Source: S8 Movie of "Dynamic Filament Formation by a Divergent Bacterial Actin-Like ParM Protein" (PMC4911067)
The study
The authors rebuild the parMRC partitioning system of the Staphylococcus aureus plasmid pSK41 in a rod-shaped host, E. coli DH5α, and use fluorescence microscopy to study ParM in living cells. ParM is an actin-like protein known to polymerise in vitro; ParR is a DNA-binding protein that binds the parC repeats.

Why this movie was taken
It belongs to a set in which different parts of the system are supplied alongside ParM-YFP. Here cells carry two plasmids: pSK9026, expressing ParM-YFP, and pSK9113, with full-length parR transcribed from the par promoter and parC moved downstream of parR. This arrangement lets loss of parC be told apart from unregulated parR expression. The single grey channel is YFP fluorescence, reporting ParM-YFP. Mid-logarithmic cells on an agarose pad, 100x oil lens, one image every 10 s for 5 min (31 frames), aligned to correct drift. No clock or scale bar is visible in the frames.

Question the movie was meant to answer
How is ParM-YFP arranged in these cells, and does that arrangement change or stay the same over 5 min?

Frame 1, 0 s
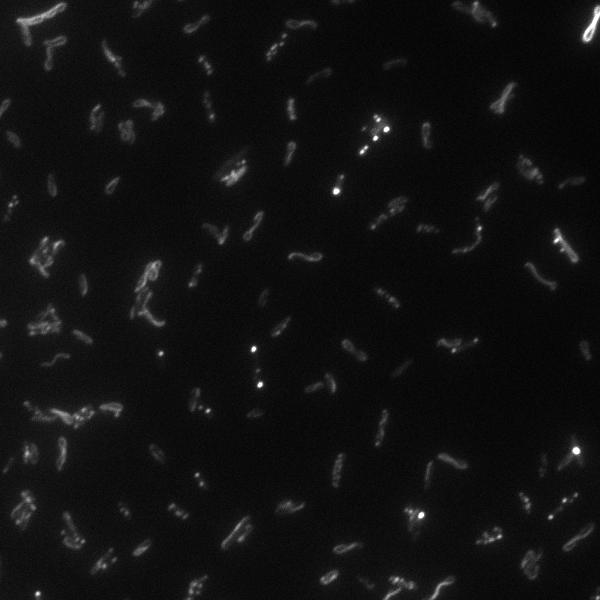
Each E. coli cell here carries a borrowed plasmid-segregation machine from S. aureus pSK41. In such systems ParR binds the parC repeats, forming a complex that engages the actin-like ParM; in the better-studied R1 relative, ParM filaments growing between ParR-parC complexes push sister plasmids apart. ParR bound to parC beside the promoter is also expected to repress par transcription. With parC moved downstream, the DNA site is still present but that brake is probably lost, so ParR may be abundant. The movie asks how ParM-YFP is arranged under these conditions, and whether that arrangement turns over within 5 minutes.

ParM is already assembled in many cells, but not in one form. Some cells hold long, often curved cables or narrow loops running along the cell axis, probably bundles of many filaments, since single ones would be below resolution. Others carry rows of discrete foci, and a few concentrate ParM-YFP in one or two intense spots, which could be compact assemblies or aggregates. Fainter cells look more diffuse. Differences in ParM-YFP or ParR level could produce this variety, but neither ParR nor plasmid DNA is labelled, and a single frame cannot distinguish stable polymer from steady turnover.

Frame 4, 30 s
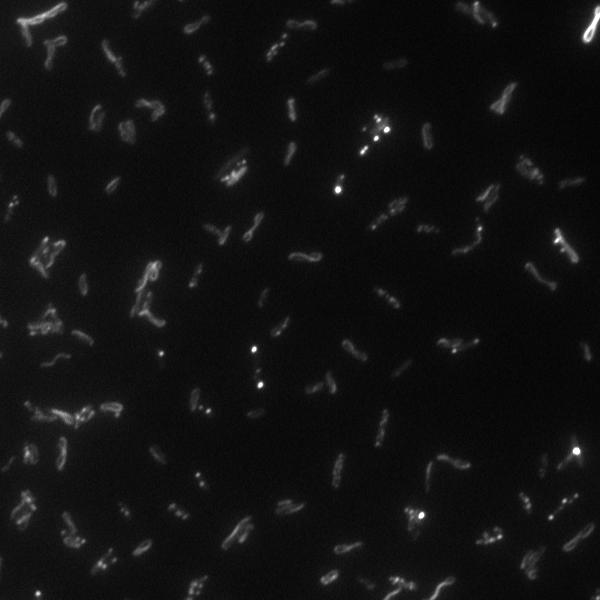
ParM-YFP keeps its overall organisation within each cell over these 30 s, but the cables are not rigid. Most cells that had a cable, a loop or a row of foci still have the same form, while many cables shift inside their cells. One short cell's loop closes into a more solid rod, and a patchy neighbour elsewhere resolves into parallel strands. Bending, sliding or rotation of bundles through the focal plane could each produce this, as could local gain and loss of subunits. Passive wobble alone is a poor explanation: in this study's companion cells lacking ParR, parC or both, ParM-YFP cables look almost unchanged over the same time.

Most of the intense foci hardly move relative to their cells, as expected for large assemblies that are anchored or too bulky to diffuse far. One exception slips slightly toward a fainter companion spot. No cable clearly extends from end to end or collapses, so nothing like the rapid growth and shrinkage of R1 ParM filaments is visible at the bundle scale. Subunits could still exchange without changing bundle shape.

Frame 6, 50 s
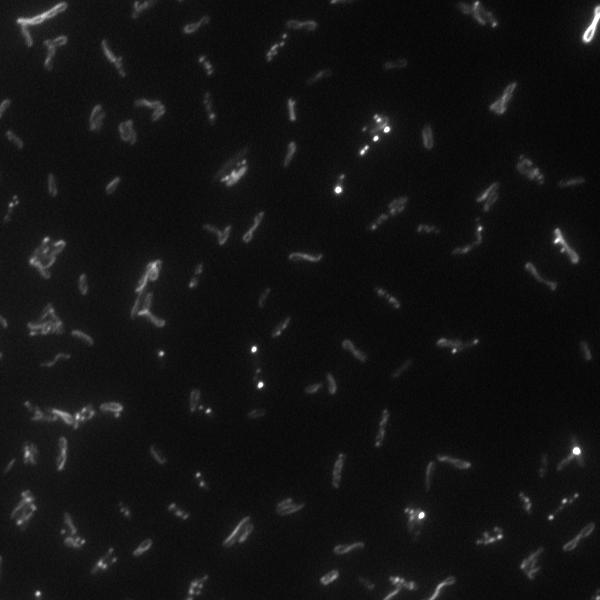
ParM-YFP polymer keeps changing shape inside cells, and the dimmer cables change most. A faint cable in a small cell at the left edge is wavy at first and nearly straight by 50 s. In another dim cell, ParM-YFP goes from a broad smear to a thin curved line, and an S-shaped loop in a longer cell narrows. Each cell's total ParM-YFP stays nearly constant, but free and polymerised ParM both count in that total, so it cannot tell bending or sliding from subunits leaving one stretch of polymer and joining another. In a curved cable near the right edge, the share of ParM-YFP in one end third has risen from about 34% to 42% since the start. That is movement along the cell, which a bundle merely rolling in place around the cell's inner surface would not produce.

The brightest cable keeps its outline, perhaps because a thick bundle is stiffer. Rows of foci largely keep their number and spacing, and the intense spots stay put. Freely diffusing clusters would have scattered, so these assemblies are probably held in place or crowded. Nothing here shows that ParR or parC anchors them.

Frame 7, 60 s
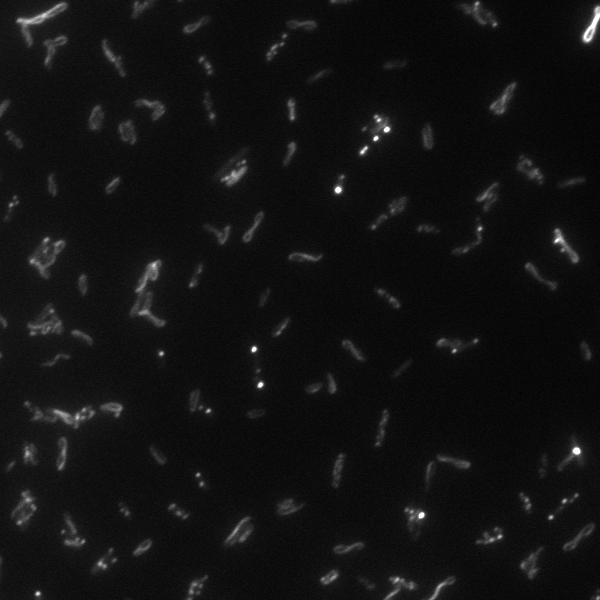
ParM-YFP stays assembled in the same basic forms, and fine, local rearrangement continues within the bundles. In a dim cell whose ParM-YFP traced a thin curved line at 50 s, the signal is broader and less defined at 60 s. A thin bundle shifting along the cell's inner surface or in and out of focus could do this within 10 s, and so could quick local loss and regrowth of polymer; one such change does not favour either.

The thicker cables, most loops and the intense spots hold their shape and place, and even the faint wavy cable between neighbouring cells keeps its bends. Thin bundles therefore do not all move at every moment. After a minute, no cable has visibly collapsed or elongated across a cell. That argues against bundle-wide dynamic instability on this timescale, but says little about turnover of single filaments.

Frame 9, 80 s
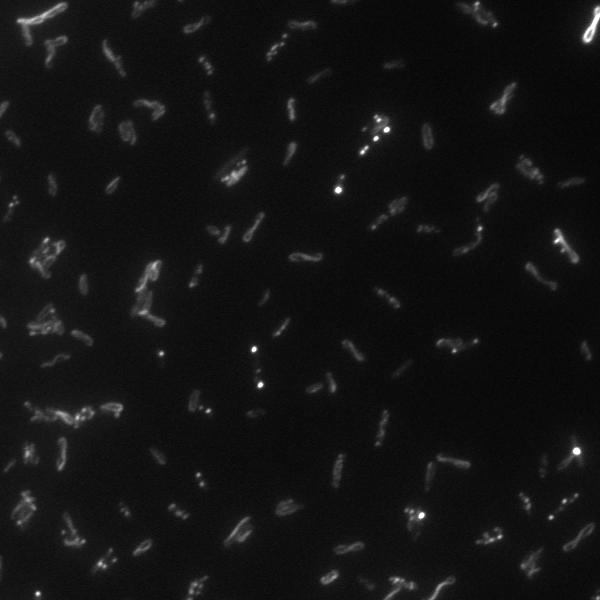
ParM-YFP bundles are remodelling between loops and lines within their cells, still without a cable visibly sweeping from pole to pole. In one cell a sinuous cable now looks like a flattened, nearly closed loop with rounded ends. The thin strand in one arm of a V-shaped cell pair gathers into a compact oval, and a frayed assembly near a longer cell pair rounds into a ring. Changes run both ways: one dim cell's single line broadens, while another's broad signal narrows.

Some changes accumulate rather than flicker. In the curved cable near the right edge, one end third now holds about 45% of the cell's ParM-YFP, against 34% at the start, and the opposite end has thinned. Flexible bundles turning around the cell periphery would show the same polymer from different sides and could explain the loops and lines, but this drift needs polymer sliding lengthwise, or subunits lost at one end and added at the other. The gathered strand could arise either way. The brightest cable and the intense spots hold their places, so most of the change is in thinner bundles.

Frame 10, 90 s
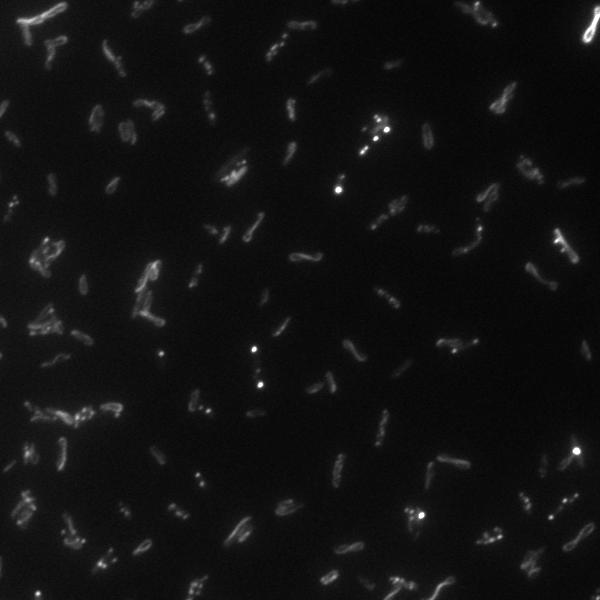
ParM-YFP bundles keep shifting within cells whose overall pattern is stable. The compact oval in one arm of the V-shaped pair has already spread back into a patchy strand, so the gathering noted at 80 s was transient. A small bundle rolling or flexing through the focal plane could return this quickly, but so could polymer that exchanges subunits fast. In this study's photobleaching movie with ParR and parC present, a bleached stretch of a similar wavy cable regains ParM-YFP relative to the rest of the cable within tens of seconds. That is ParM moving in these cables, though in a cell with a different par plasmid from the one here.

Other faint cells change too: one thin line broadens into a diffuse patch. In the middle cell of a long cluster, ParM-YFP resolves more clearly into parallel strands, which probably reflects bundles along opposite sides of the cell.

The thick cables, rows of foci and intense spots stay in place. After 90 s, ParM's arrangement fluctuates locally without visible growth or collapse across a cell.

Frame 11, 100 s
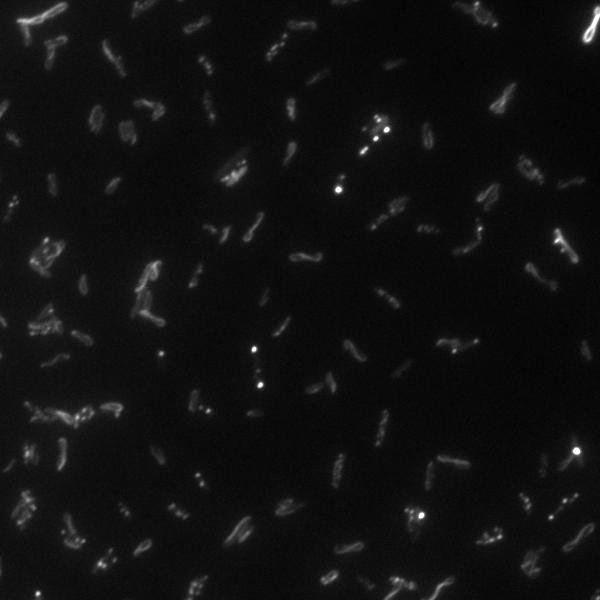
ParM-YFP rearranges over these 10 s at much the same modest pace as before: each cell keeps its cable, loop, row of foci or intense spots, and thin bundles shift slightly. In the upper cell of the long central cluster, the hooked bundle shows a clearer bend, while the small loop at one end of a nearby slender cable looks less open. These shifts are no larger than the earlier reversible ones. They fit flexing or local subunit exchange, and none reveals net polymer growth or loss.

The paired intense spots with only faint signal between them keep their separation. If they share one cell, they have probably gathered much of its ParM, and may lie near its poles, where crowding by the nucleoid confines protein aggregates in E. coli [PMC3636022]. That could hold them still without ParR-parC anchoring, but cell outlines and DNA are not visible.

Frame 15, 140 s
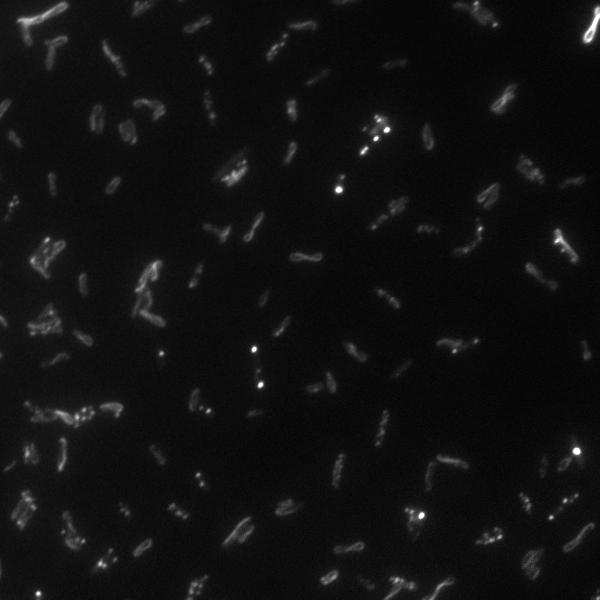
ParM-YFP bundles continue to open, narrow and straighten within cells, and over these 40 s some changes build over several frames rather than flickering. In a cell to the right of the paired intense spots, ParM-YFP leaves the end that was brightest at the start and gathers toward the middle: that end third falls from about 35% to 24% of the cell's signal while the middle third rises from 39% to 49%. The total hardly changes, so existing ParM is being moved along the cell, by a bundle sliding or by subunits leaving one end and joining polymer elsewhere.

In the V-shaped pair, one arm's strand lengthens from about 120 s until it appears to meet its neighbour's signal by 140 s. Growth from free subunits would not raise the cell's total signal, so growth, unfolding and sliding all remain possible. The apparent contact does not show that the two cells share a filament.

Elsewhere, a short rod opens into a narrow loop, and a line beside an intense spot becomes a small ring. The brightest cable, most rows of foci and the intense spots persist in place, so the type of ParM assembly is mostly stable while cables reshape.

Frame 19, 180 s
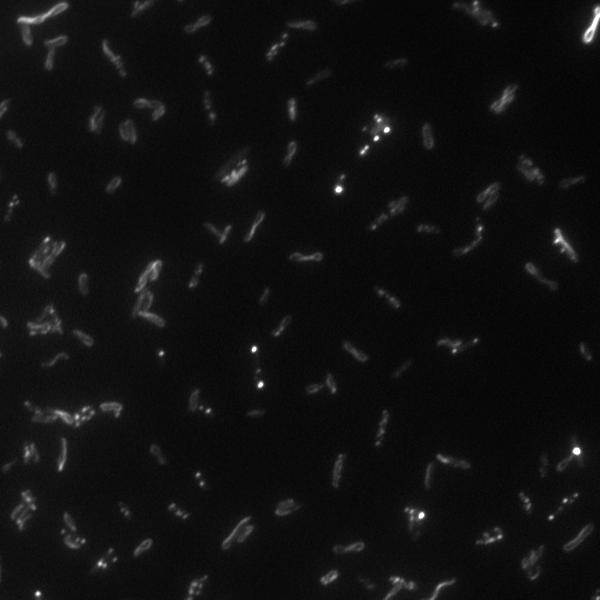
ParM-YFP bundles keep changing shape within cells while each cell's total ParM stays nearly constant. Much of the change is conversion between open loops and single lines, and it runs both ways. A sinuous single cable near the right edge opens into two close, parallel strands, as a looped bundle, or two bundles along opposite sides of the cell, would look when turned from edge-on to face-on. To the right of the paired intense spots, the bulge that had gathered mid-cell draws out into a thinner line, and ParM-YFP begins to rise in the end opposite the one that was brightest at the start.

In an angled pair near the lower right, the faint strand that had reached its neighbour's signal draws back by 180 s, so apparent contact between cells is no evidence of a shared filament. In the brighter cell of that pair, ParM-YFP thins at the far end and brightens toward the corner where the cells meet. Turning a bundle in place would not shift it lengthwise, so sliding or subunit exchange probably contributes.

The rows of foci and intense spots still hold their places after three minutes, so these assemblies are long-lived, though their subunits might not be.

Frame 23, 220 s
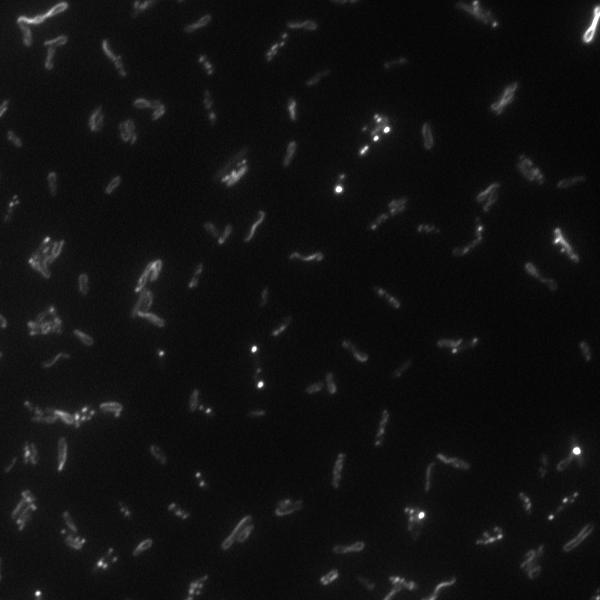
ParM-YFP moves lengthwise as well as changing shape. In the cell to the right of the paired intense spots, the end opposite the originally bright one now holds about 46% of the signal, up from 32% at 180 s, while the middle third falls from 44% to 30%. Over the movie so far, the bulk of that cell's ParM-YFP has passed from one end, through the middle, to the other without a real change in total. Sliding of a bundle or polymer lost behind and added ahead could both do this.

Near the left edge, below the long cluster, a fairly bright rod widens over successive frames into a narrow loop by 220 s. Its bright lower end persists, while each side looks fainter than the original line, as if the rod had spread or rotated into view, though subunit exchange could contribute. Reshaping is thus not confined to the faintest bundles.

Other cells change the opposite way: a partly looped cable near the center becomes a thin S-shaped strand, and a dumbbell-like loop narrows through its middle to a wavy line. The brightest cable keeps its looped end, and the intense spots and most rows of foci hold their positions.

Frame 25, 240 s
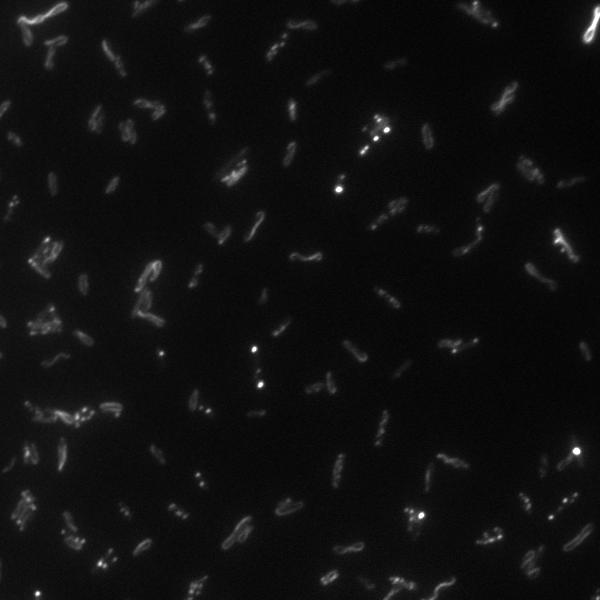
ParM-YFP bundles still reshape over these 20 s, and several loops close up into lines. The loop near the left edge that was open at 220 s closes again: ParM-YFP brightens along one side and the lower part while the upper end dims, so the opening lasted only tens of seconds. In the cell to the right of the paired intense spots, two end accumulations that looked nearly separate are now joined by a thin continuous strand. They are probably dense parts of one cable rather than independent particles, though a new connection cannot be excluded.

A short rod in the upper centre has been condensing over several frames and now has most of its ParM-YFP in one compact spot, with little change in total signal. A cell can therefore pass from cable-like to spot-like, either by folding of a bundle or by subunits collecting at one place.

The touching arms of the V-shaped pair look much as they did 20 s ago. The brightest cable, intense spots and most rows of foci remain in place.

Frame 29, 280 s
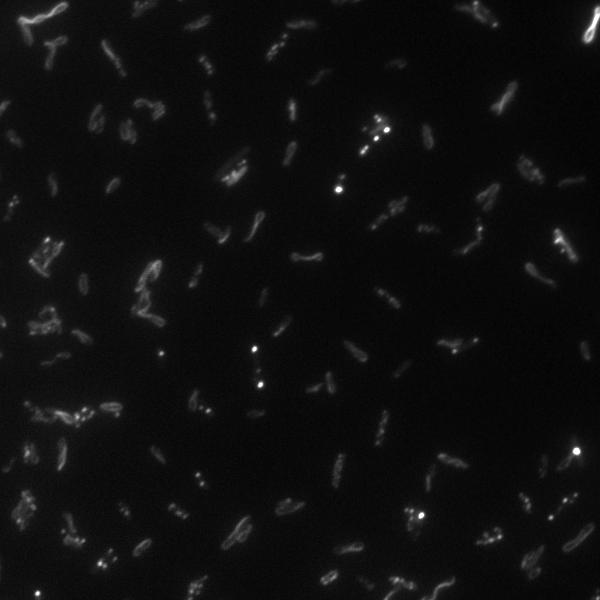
ParM-YFP bundles go on folding and straightening inside their cells, and the fluctuations still build no end-to-end cable. In the dense cluster near the left edge, the uppermost assembly changes over successive frames from a patchy arc to a small ring at 280 s, while the oval in the middle cell of the long central cluster twists into narrower, crossing strands. The wavy line near the centre, which had formed from a dumbbell-like loop by 220 s, straightens and regains rounded ends. A looped bundle in the upper right merges into one thicker line, probably as its two sides overlap. Such back-and-forth change shows no net assembly, but it does not separate flexing from balanced subunit loss and gain.

In the cell to the right of the paired intense spots, the bright end accumulation spreads back toward the middle.

The thin wavy cable at the left now shows a gap after dimming in its middle. This could be severing or local subunit loss, but that stretch may simply have left focus. The brightest cable and intense spots remain in place, so the assemblies persist even as their shapes fluctuate.

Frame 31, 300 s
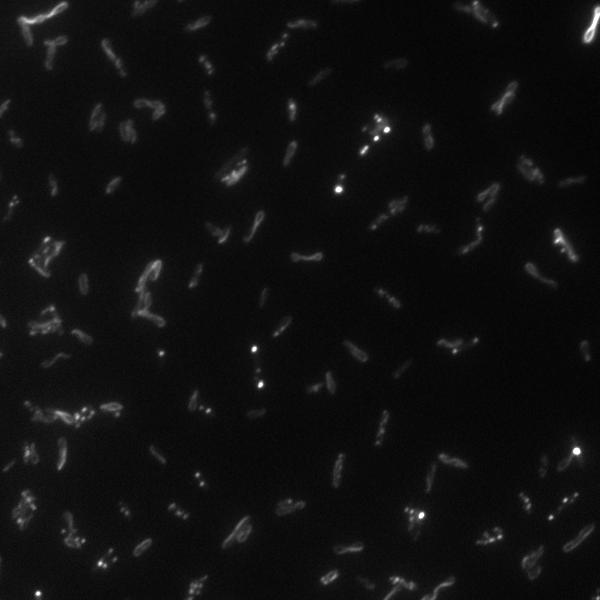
ParM-YFP bundles finish the five minutes still changing, with several of the last shapes reversing. The wavy cable at the left is continuous again, so its gap at 280 s was not lasting severing; either a stretch went out of focus or subunits refilled it. The small ring atop the nearby dense cluster reopens into a patchy arc by 290 s, and the crossing strands in the middle cell of the central cluster spread into a narrow loop. Other cells vary independently: a short cell's oval near the upper centre becomes two-lobed, while a broader line in the lower left sharpens into a thin strand.

The brightest cable, intense spots and most rows of foci have stayed in place throughout, while cables and loops reshaped and, in a few cells, ParM-YFP shifted from one end toward the other. ParM therefore forms persistent assemblies whose cables are mobile. In this study's companion cells lacking ParR, parC or both, the cables barely change over five minutes, so this mobility probably needs both partners, and parC still works from downstream of parR. How much of it is filament sliding and how much subunit turnover remains unresolved without photobleaching these cells.

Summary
In plasmid-partitioning systems of this type, ParR binds parC and the complex engages ParM, an actin-like protein that forms filaments. In R1, growing ParM filaments push sister plasmids apart [PMC3794156]. Here parC lies downstream of parR, probably weakening ParR's repression of its promoter. At 0 s, ParM-YFP was already assembled into curved cables, narrow loops, rows of foci or one or two intense spots, depending on the cell. From 30 s onward, cables flexed and switched between loops and lines. Some changes lasted seconds, others built over tens of seconds, such as the rod near the left edge that opened into a loop by 220 s and closed again by 240 s. Many reversed: a gap in a wavy cable at 280 s had closed by 300 s. In some cells ParM-YFP also moved lengthwise with little change in total: beside the paired intense spots, its bulk passed from one end (0 s) through the middle (140 s) to the other end (220 s). The brightest cable, the intense spots and most rows of foci held their places. No cable visibly grew pole to pole or collapsed. Turning of bundles in place cannot explain lengthwise shifts, so sliding or subunit exchange probably contributes.

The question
The movie answers the question clearly for visible structures. ParM-YFP is arranged as cables, loops, rows of foci or compact spots; most cells keep their type, but cables change while foci and spots hardly do. The 0, 100 and 300 s frames show the persistent brightest cable and paired spots. Reshaping is clearest in a central cell, where ParM-YFP is wavy at 0 s, dumbbell-like at 100 s, wavy at 220 s and dumbbell-like again at 300 s. Companion movies set this in context: cables in cells lacking ParR, parC or both stay almost unchanged over 5 min, whereas the full system supplied in another arrangement reshapes much as here. The mobility therefore probably needs both ParR and parC, and since ParR without parC leaves cables static, loss of parC rather than unregulated parR expression is the likelier cause of that stasis. ParR level was not measured. Single-plane images at 10 s intervals cannot separate sliding from local polymerisation. Photobleaching in a companion cell with ParR and parC shows a bleached stretch regaining ParM-YFP relative to the rest of its cable, so exchange or sliding occurs there, but these cells were not bleached.

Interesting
1. Some ParM bundles may be helical. Wavy lines, crossing strands and dumbbells interconvert (0, 100, 220, 300 s), and zigzag rows of foci could be places where a coil turns or crosses itself. Confidence is low to moderate, because flat loops could look similar. Fast three-dimensional super-resolution imaging with a membrane dye would test this.

2. Touching cells, possibly recent sisters, can hold different ParM forms, as where a bright, spotted assembly lies beside a dim, diffuse one throughout. Unequal inheritance of polymer or plasmids could cause this. The difference is clear, but its cause is uncertain. Lineage imaging with labelled plasmid and measured ParM levels would test it.

3. The spotted assemblies stay almost fixed while cables reshape around them in other cells. The intense spots may trap most of a cell's ParM as inactive aggregate, or be dense polymer near the poles. One rod condensing into a spot (about 150 to 300 s) shows that a cable can become spot-like. Confidence is low. Photobleaching recovery, electron cryotomography and polymerisation-defective ParM-YFP would help distinguish these.

